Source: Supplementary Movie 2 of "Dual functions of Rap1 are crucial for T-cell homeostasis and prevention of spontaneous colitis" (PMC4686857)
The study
The authors test what the small GTPase Rap1, in its GDP- and GTP-bound forms, does in lymphocyte interactions with blood vessel walls and in T-cell traffic in mice. They use flow chambers with a cell line and with primary T cells.

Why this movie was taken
It belongs to the flow-adhesion assay. Mouse BAF pro-B cells expressing human L-selectin and LFA-1, with Rap1a and Rap1b knocked down by shRNA, are perfused at 2 dyne/cm² and 37 °C over a monolayer of the human endothelial line LS12, pre-treated with TNFα. Movie 1 is the matching control. The text cites both for the condition without the chemokine CXCL12; the caption does not state the condition. Single grey-level panel, phase contrast, 10x objective, no fluorescent marker. The methods give a 0.32 mm² field and 3.3 ms intervals, but whether this file keeps that timing is not stated. No clock, scale bar or flow direction is given.

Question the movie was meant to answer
How do Rap1-knockdown cells move and interact with the endothelium under flow?

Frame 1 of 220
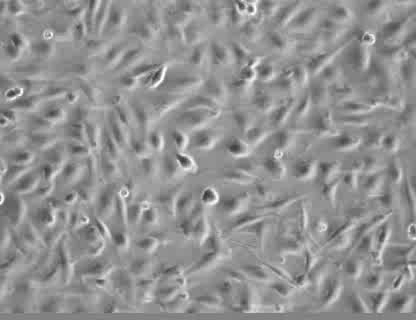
The floor of this chamber is a living vessel-wall model, a monolayer of human LS12 endothelial cells, over which BAF pro-B cells are being perfused. TNFα typically makes endothelium display more ICAM-1, along with other adhesion molecules. In lymphocytes generally, L-selectin forms brief bonds with sialylated, sulphated glycans that break and re-form under shear, so a cell rolls; LFA-1 then binds ICAM-1, slowing the cell and, once in its high-affinity state, arresting it. Chemokine normally drives that switch through Rap1-GTP. Knocking down Rap1a and Rap1b depletes the GDP-bound pool as well as the GTP-bound one, so if this is the run without CXCL12, the test is whether Rap1 also shapes LFA-1's behaviour before activation, as a brake or as a support.

The endothelium looks close to confluent: spread, elongated cells lie in local swirls with no single shared alignment, probably because they grew without prolonged flow. Scattered on it are small, round, phase-bright bodies, sparse and mostly single, that could be BAF cells touching the surface. Some, especially the larger or angular ones, may instead be rounded or loosely attached endothelial cells. A single frame cannot separate rolling, arrested and resident cells; displacement over the next frames will.

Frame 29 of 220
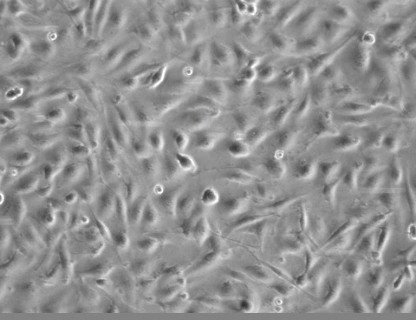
Rap1-depleted BAF cells are capturing on the endothelium and rolling at very different speeds, so losing Rap1 has not abolished contact under flow. The small round cells all travel left to right, which sets the flow direction. Streaks mark unbound or barely tethered cells crossing too fast to resolve. One newly arrived cell rolls about one diameter per frame, passes the bright angular endothelial cell and then slows roughly tenfold; another along the lower edge brakes just as strongly after crossing nearly a third of the field. One near the centre hardly moves at first, then lets go and rolls several diameters on. One in the upper left creeps less than a diameter; one right of centre stays almost fixed.

Stop-and-go movement fits a handful of bonds forming upstream and breaking downstream. L-selectin probably supplies the rolling, with brief LFA-1–ICAM-1 binding lengthening pauses, though uneven ligand could do the same. Only the matching control can show Rap1's contribution. The larger, dark-centred and angular bodies have not moved, supporting their being resident endothelial cells.

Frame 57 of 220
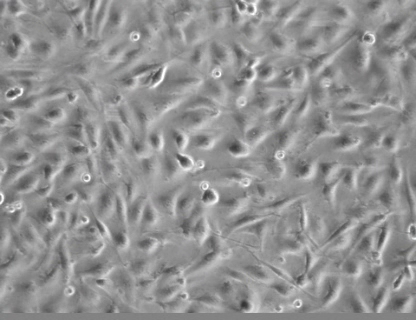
Rap1-depleted BAF cells keep being caught from the flow, and they alternate between slow rolling and release rather than settling into firm arrest. The upper-left cell, barely creeping earlier, let go, jumped several diameters and slowed again. The central cell did the reverse, rolling quickly and then decelerating almost to a halt at the upstream edge of the rounded endothelial cell, where more bonds or locally disturbed flow could be braking it.

Two slow rollers, this one and another above centre, were each overtaken by a faster cell on nearly the same path. Uneven endothelial ligand alone is therefore less likely to explain the range of speeds; the cells probably also differ in how many L-selectin and LFA-1 bonds they hold, perhaps through receptor density, microvilli or leftover Rap1.

Right of centre, one cell has stayed almost fixed throughout, still round and unspread, so lasting attachment remains possible. More rollers now occupy the monolayer as perfusion continues.

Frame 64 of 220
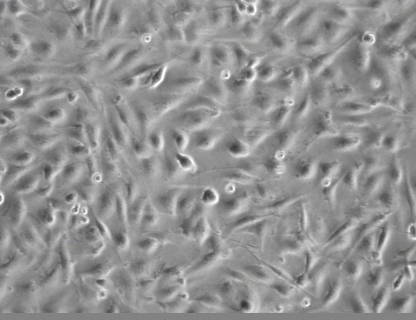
Rap1-depleted BAF cells keep renewing reversible bonds with the endothelium, and the same cell can switch between slow and fast rolling. The central cell that had stalled at the rounded endothelial cell first barely moved, then edged past it and sped up downstream, so that halt was a pause rather than arrest. A cell near the bottom left did the opposite, rolling quickly, then nearly stalling before moving again. Several others moved only about one diameter, while one released beside the dark angular cell covered roughly eight.

A small cluster of cells swept in at the left and braked beside a body already on the monolayer. Contact with that body, or several cells pooling their bonds, could explain this, as could a ligand-rich patch.

The fixed round cell right of centre held even as a faster cell passed alongside. Its hold probably involves LFA-1–ICAM-1 bonds, though it could be a resident cell; Rap1's contribution still needs the control.

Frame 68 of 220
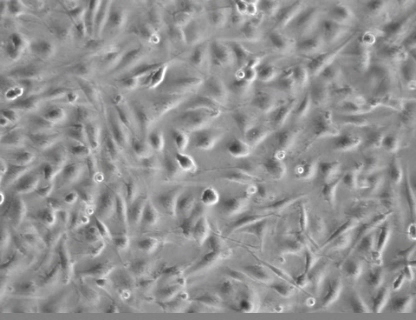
Rap1-depleted BAF cells show both halves of the tethering cycle here, capture and release. Just below the fixed round cell, a smeared, fast-moving cell comes into sharp outline and then rolls only about two diameters in uneven steps, as a new tether would produce. Nearby, two rollers do the reverse, moving slowly at first and then releasing; the upper one travels roughly seven diameters. Once a trailing bond breaks, the remaining bonds bear more force and can fail in quick succession. That cell still lags behind the long streaks of free cells, so it is probably skimming the endothelium or briefly retethering.

Other rollers advance a couple of diameters or less, and one slows on reaching the bright endothelial group above centre, again linking braking to local contact or disturbed flow. The fixed round cell holds without spreading. Weak, short-lived L-selectin tethering could explain most of this motion; how much LFA-1 adds cannot be separated here.

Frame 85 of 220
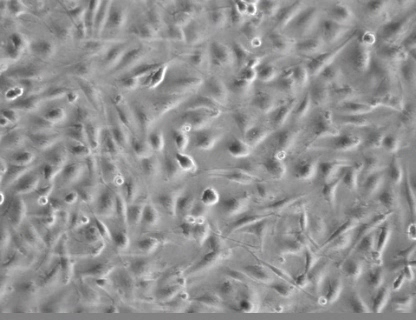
The adhesive bonds of Rap1-depleted BAF cells still support slow rolling but rarely hold, so capture and loss run side by side. The cluster that had braked beside the resident body pulls away, creeps briefly, then tumbles and accelerates downstream while the body stays. Neither contact with that body nor pooled bonds therefore arrested it; its larger profile probably also catches more drag.

A single cell just above the cluster's path rolls smoothly for about two diameters, and one near the bottom right creeps only about one, as continual bond turnover would produce. The upper-left roller instead moves slowly, jumps about five diameters, then slows again, fitting bond failure followed by retethering.

Several other rollers disappear from the surface, including the one at the bright endothelial group, whose slowing was also temporary. Two newcomers appear, one decelerating near the dark angular cell. The fixed round cell remains the exception, still unspread. Reversible L-selectin tethering remains sufficient to explain most of this; a support role for Rap1 still needs the control.

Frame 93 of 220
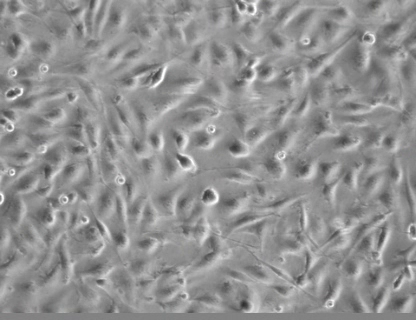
Rap1-depleted BAF cells are being recruited faster than in the last interval: about five new round cells appear on the endothelium at the upstream side. Two follow nearly the same path, but the leader rolls ahead while the follower creeps, again suggesting that individual cells differ in bond number.

Established rollers keep changing pace. The cell near the rounded endothelial cells at centre creeps, speeds up, then slows after about 2.5 diameters. The one near the bright endothelial group above centre creeps, then jumps several diameters, as expected if one bond breaks and the rest fail under load. A third, at left, decelerates almost to a halt beside a dark-centred body, though earlier halts of this kind proved temporary.

The cluster moves off downstream as a blurred, probably lifted object, outrunning the single rollers. The fixed round cell holds, and a second cell left of centre now barely moves, so near-arrest is possible with Rap1 depleted. Whether residual Rap1 or basal LFA-1 binding supports it cannot be told here.

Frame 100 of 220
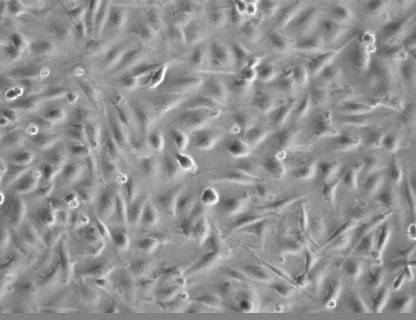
The newly captured Rap1-depleted BAF cells are rolling on in uneven steps, each at its own pace, while hardly any new cell joins them. In the upper-left pair, the leader steps forward while the follower only creeps; then the follower surges too, and both cover about three diameters. Pace therefore changes within a cell over time, so the stable difference in bond number I suggested earlier is weakened; chance bond turnover could suffice.

Below them, one newcomer speeds up progressively, blurs and is lost from the surface, as expected when its remaining bonds fail under load. The opposite happens at upper right: a roller jumps about five diameters, then brakes against a bright round resident cell. The cell that had stalled beside the dark-centred body at left now edges past it, so that halt was again temporary.

The fixed cell right of centre holds, and the near-arrested one left of centre scarcely moves. Sustained attachment thus remains possible but rare; whether Rap1 loss makes it rare needs the control.

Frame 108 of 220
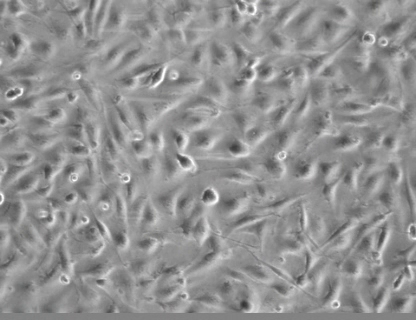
Rap1-depleted BAF cells go from fast skimming to near-arrest within this interval, but most others only slow briefly or let go. One newcomer at lower left enters at about 1.5 diameters per frame, already several-fold slower than the free-flow streaks, takes progressively shorter steps and almost stops, as expected if bonds accumulate faster than they break. A cell at left also decelerates nearly to a halt; whether either hold lasts remains to be seen.

The upper-left leader surges away from its steadily rolling follower, then brakes on reaching the bright angular endothelial cell and creeps past its downstream edge. An earlier roller slowed there too, so this site probably imposes extra drag through more ligand or locally slowed flow, on top of chance bond turnover.

Release continues: a roller below the pair moves evenly, then blurs and accelerates. One above centre also speeds up and blurs, then moves on at nearly two diameters per frame, so it probably skims close to the surface rather than rejoining the free stream. The upper-right cell slips past its resident neighbour, so that braking was temporary. The fixed cell holds, and the near-arrested one creeps less than a diameter.

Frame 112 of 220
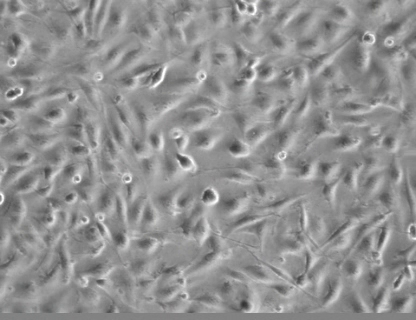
Rap1-depleted BAF cells again fail to turn most of their braking into lasting adhesion. The lower-left newcomer that had almost stopped rolls on about two diameters, so that was not arrest; the one at left holds better, creeping less than half a diameter. The bottom-right roller creeps, blurs and is lost, and another at left takes ever longer steps while blurring, as expected when bonds fail faster than they re-form.

Capture continues. One fast cell passes a small stationary body at lower left and slows just beyond it, and a new cell at the upper left decelerates soon after entering. The roller released above centre, now well downstream, sharpens and nearly stops, then slips again, so a skimming cell can regain bonds and lose them within a few frames. The upper-left leader, clear of the angular endothelial cell, speeds up and then takes shorter and shorter steps, so bond accumulation can slow a roller without that obstacle. A cell nearing the central rounded endothelial cells keeps an almost even pace, so such sites do not always brake.

The fixed cell holds, and the near-arrested one barely creeps.

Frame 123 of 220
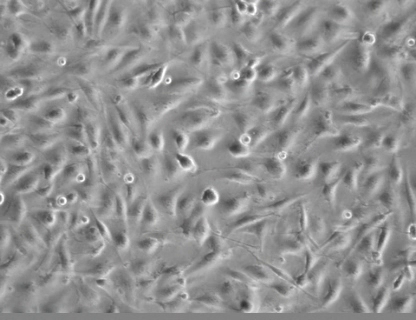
Rap1-depleted BAF cells can still slow sharply after capture, but attachment remains easily lost. The central cell passes the upstream rounded endothelial cells fast and blurred, then sharpens and creeps beside the next one, as expected if it gains bonds near the surface. A new cell at right takes ever-shorter steps, while one at lower left surges, then slows beside a dark-centred resident.

The upper-left follower reaches the bright angular endothelial cell and slows only at its downstream edge, as its leader did. A blurred cell overtakes it there at almost constant pace. The site therefore does not brake every passing cell; locally slowed flow alone is a weaker explanation, although the overtaking cell may be slightly higher.

The cell that had slowed beyond the small stationary body accelerates away, and another lower-left cell is lost. The fixed cell holds, while the two near-arrested cells creep only about 0.2 and 0.4 diameter, so near-stationary contact can outlast several capture-and-release events without Rap1 being fully present.

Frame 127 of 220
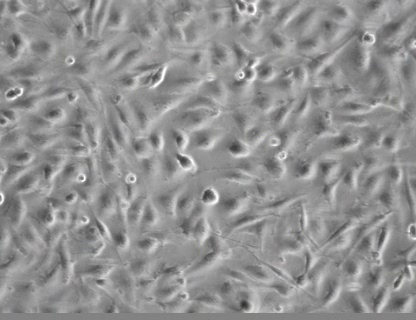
Release dominates this interval: four Rap1-depleted BAF cells that had just slowed all come free, while no new cell clearly settles. The upper-left follower leaves the downstream edge of the angular endothelial cell in lengthening steps. The lower-left cell pulls off its dark-centred resident sooner and covers about seven diameters. Both lose their sharp outline while still trailing far behind the free-flow streaks, so they have probably lost most of their bonds and are skimming just off the surface. The central cell goes differently, hardly moving at first and then jumping about three diameters, as if a last load-bearing bond had failed. The cell at right is simply lost. Slowing thus did not mature into arrest here, as expected of L-selectin bonds without stable LFA-1 binding.

Others stay attached. A roller at upper left advances about one diameter, another creeps past the bright endothelial group, and the two near-arrested cells shift a quarter-diameter or less. The fixed cell holds. Individual contacts therefore differ greatly in lifetime even with Rap1 depleted.

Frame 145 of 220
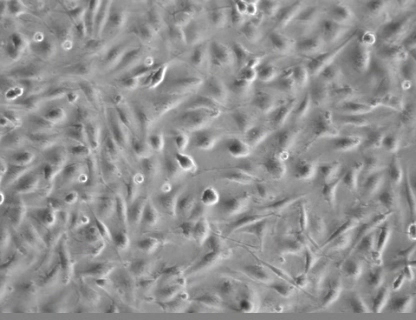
Capture regains ground after the burst of release, as Rap1-depleted BAF cells again turn fast contact into slow rolling. At upper right, a blurred cell that passed the bright endothelial group sharpens and shortens its steps from about three diameters to less than one, as expected when bonds form faster than they break; the roller at that group pulls away instead. The cell released at centre also slows and sharpens, then leaves the field, so slipping was not complete detachment.

Two newcomers enter almost together at upper left and separate, the leader moving faster. Another arrives past the near-arrested cell left of centre and rolls on. The older upper-left roller alternates slow and fast steps on its way to the angular endothelial cell.

The near-arrested cell creeps steadily by under one diameter. The "fixed" cell also edges downstream, by about a fifth of a diameter, so it is more likely an extremely slow BAF roller than a resident, and its hold is probably not true arrest.

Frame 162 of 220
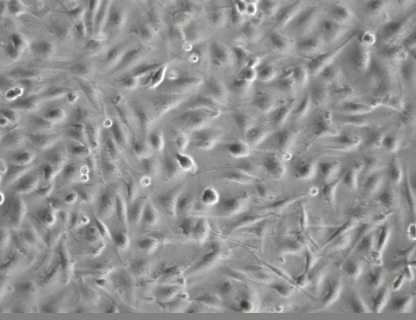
Neighbouring cells now appear to take part in braking, although most bonds of Rap1-depleted BAF cells still turn over quickly. A newcomer, at first blurred, slides up to the near-arrested cell at left, slows sharply and settles beside it. In other leukocytes, L-selectin can tether cell to cell through PSGL-1 (PMC6527602); simple obstruction or shared sticky endothelium could do the same.

The upper-left leader accelerates and blurs, then sharpens and slows beyond the angular endothelial cell, alongside an older roller whose steps shorten to under half a diameter. Its follower also speeds up and blurs but keeps going: it passes close beside the slowed leader and skims ahead. Two cells on almost the same path thus part because one regains bonds and the other does not, although the overtaking cell may ride slightly higher. The central cell brakes at a rounded endothelial cell, then slips past, covers about ten diameters and sharpens again, as expected of release and retethering.

The near-arrested cell left of centre creeps about 0.7 diameter and the former "fixed" cell about a third. This renewed drift strengthens the reading of very slow rolling, probably sustained by repeated bond replacement rather than stable LFA-1 arrest.

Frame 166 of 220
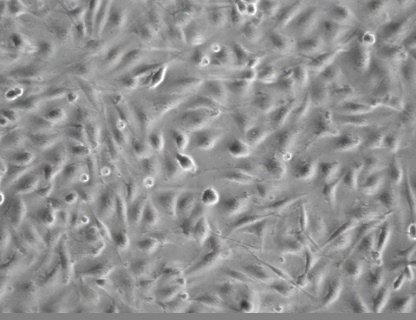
The newcomer that settled beside the near-arrested cell at left leaves again at once, so neighbour contact, whether through bonds or by obstruction, only paused it. It rolls off in even half-diameter steps, covering about two diameters and staying round and sharply outlined. That points to regular bond turnover at the surface, while its near-arrested neighbour stays behind.

Among the rollers past the angular endothelial cell, the upper one speeds up and blurs as it overtakes its companion, then sharpens and slows after about three diameters; the other covers just over one. Their closeness suggests bond number or timing sets pace more than local flow, though fine-scale ligand differences remain possible. Another blurred cell follows in long steps without clearly settling. The retethered cell at right lengthens its steps to about two diameters per frame and blurs, so its renewed hold was brief.

A roller above left nearly stops after about 1.5 diameters. The near-arrested cell left of centre creeps a third of a diameter; the former "fixed" cell holds. Rap1-depleted BAF cells thus still brake readily but hold only rarely.

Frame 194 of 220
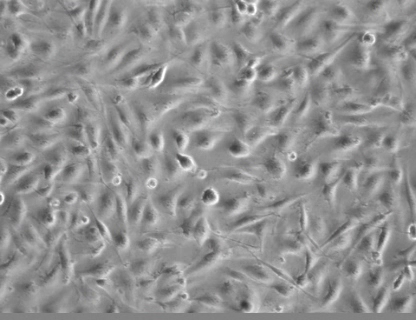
Long-held attachments of Rap1-depleted BAF cells prove reversible too. The near-arrested cell at left creeps, then from midway speeds up and covers just over three diameters, staying round and sharp. Its hold was therefore a prolonged pause, with probably fewer bonds now supporting a return to rolling.

The cell that had left its side rolls on to the near-arrested cell left of centre, slows from about 0.4 diameter per frame to about a tenth as the two come into near contact, then blurs and jumps about five diameters. Cell–cell bonds, obstruction or shared ligand could explain this second brief braking beside a neighbour. The neighbour shifts only about 0.3 diameter, so any link was too weak to drag it along.

The roller above left resumes, passes the central rounded endothelial cells in uneven steps and is lost, as are both rollers beyond the angular cell. One blurred newcomer enters at lower left without yet braking. The former "fixed" cell drifts about half a diameter, again fitting very slow rolling rather than stable LFA-1 arrest.

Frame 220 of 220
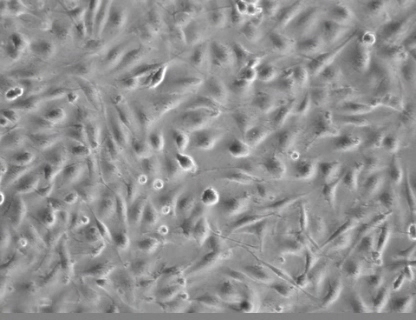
Rap1-depleted BAF cells end the movie as they began, rolling, slipping and being captured without visibly progressing to firm arrest. The cell that escaped near-arrest at left keeps rolling in sharp outline, about 2.6 diameters in steps well under one, and closes on its neighbour left of centre, which creeps about 0.7 diameter. The former "fixed" cell drifts about a third.

The lower-left newcomer brakes to about a tenth of a diameter per frame beside a dark-centred resident. A second cell passes it there, pauses just ahead, then accelerates, blurs and is lost. The newcomer slips free too, reaching about one diameter per frame, but slows again at the end to a fifth of that or less, so its bonds re-form after nearly failing. Below them another cell enters already slow, speeds up, pauses beside a small stationary resident, then jumps several diameters and sharpens again. Braking beside residents as well as beside other BAF cells favours obstruction, local flow or ligand over cell–cell bonds alone. One more cell appears behind it, while the cell released near centre is gone.

Every closely followed attachment has thus proved mobile, fitting L-selectin rolling with little stable LFA-1 adhesion. Whether Rap1 loss weakened or lengthened these contacts requires the matched control.

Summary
Rap1-depleted BAF cells are caught from flow by TNFα-treated LS12 endothelium, roll while bonds form upstream and break downstream, and slip away when the remaining bonds fail. Absolute time is uncertain. If the file shows the whole 0.32 mm² field, free cells streak about 70 µm within one frame; at 3.3 ms that is over 20 mm/s, about tenfold too fast for cells near the wall at 2 dyne/cm². An interval near 33 ms, and a movie of about 7 s, is more likely, so I give frames.

By frames 29–57, the cells alternated between rolling, slowing and release. Capture rose around frame 93. At 108 one cell slowed from fast skimming almost to a stop, then rolled on by 112. Release dominated by 127, and capture recovered by 145. The slowest attachments gave way late: one cell left near-arrest by 194, and the cell I first called fixed moved almost two diameters over the movie. The endothelium stayed in place.

My notes leaned toward L-selectin as the main support. That was too firm: in other leukocytes, LFA-1 of intermediate affinity can also support slow rolling (PMC8417109).

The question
Largely answered once Movie 1 is set beside this one. Rap1-knockdown cells tether readily, roll at widely varying, stop-and-go speeds, often release and retether, and do not visibly spread. Frames 68, 85 and 127 show capture and release; 108–112 show a halt resolving into rolling; 1, 68, 145 and 220 together show that even the slowest cell drifts.

The control was filmed over the same patch of endothelium, with the same residents in place. Its free-flow streaks are at least as frequent (about 13 per frame against 9) and equally long, yet it has about one slow, sharply resolved cell per frame, mostly a single near-stationary body, against about seven here. In this pair, losing Rap1 therefore goes with more rolling, and neither ligand on the monolayer nor the supply of cells readily explains the difference. This fits published work in which Rap1-GDP suppresses lymphocyte rolling through the kinase LOK and phosphorylation of ezrin, radixin and moesin (PMC7413538).

One pair of movies cannot show variation between runs, or effects of which cells were perfused first. The movie cannot say which receptor carries the rolling; that needs blocking antibodies. A recording this short may also miss late arrest, and the absence of CXCL12 is not confirmed.

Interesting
1. The slowest cell speeds up. It drifts about 0.2 diameter over frames 1–68 but about one over 145–220. It may be losing bonds gradually, or reaching ligand-poor endothelium. The drift is fairly certain, the cause is not. Test with longer tracking and LFA-1 or ICAM-1 blockade.

2. Slow rollers share a lane left of centre (frames 108, 145 and 220). A ligand-rich strip or locally sheltered flow could explain this; so could chance, with so few cells. Confidence is low to moderate. Test by staining the same monolayer for ICAM-1 and L-selectin ligands, and by reversing flow.

3. Rollers brake briefly beside slow neighbours (frames 162 and 194). L-selectin–PSGL-1 bonds between BAF cells could help recruitment, but rollers also brake beside resident endothelial cells (frames 93, 123 and 213), so obstruction or a sticky patch fits at least as well. Confidence in cell–cell bonding is low. Test with PSGL-1 blockade and inert, cell-sized beads as obstacles.

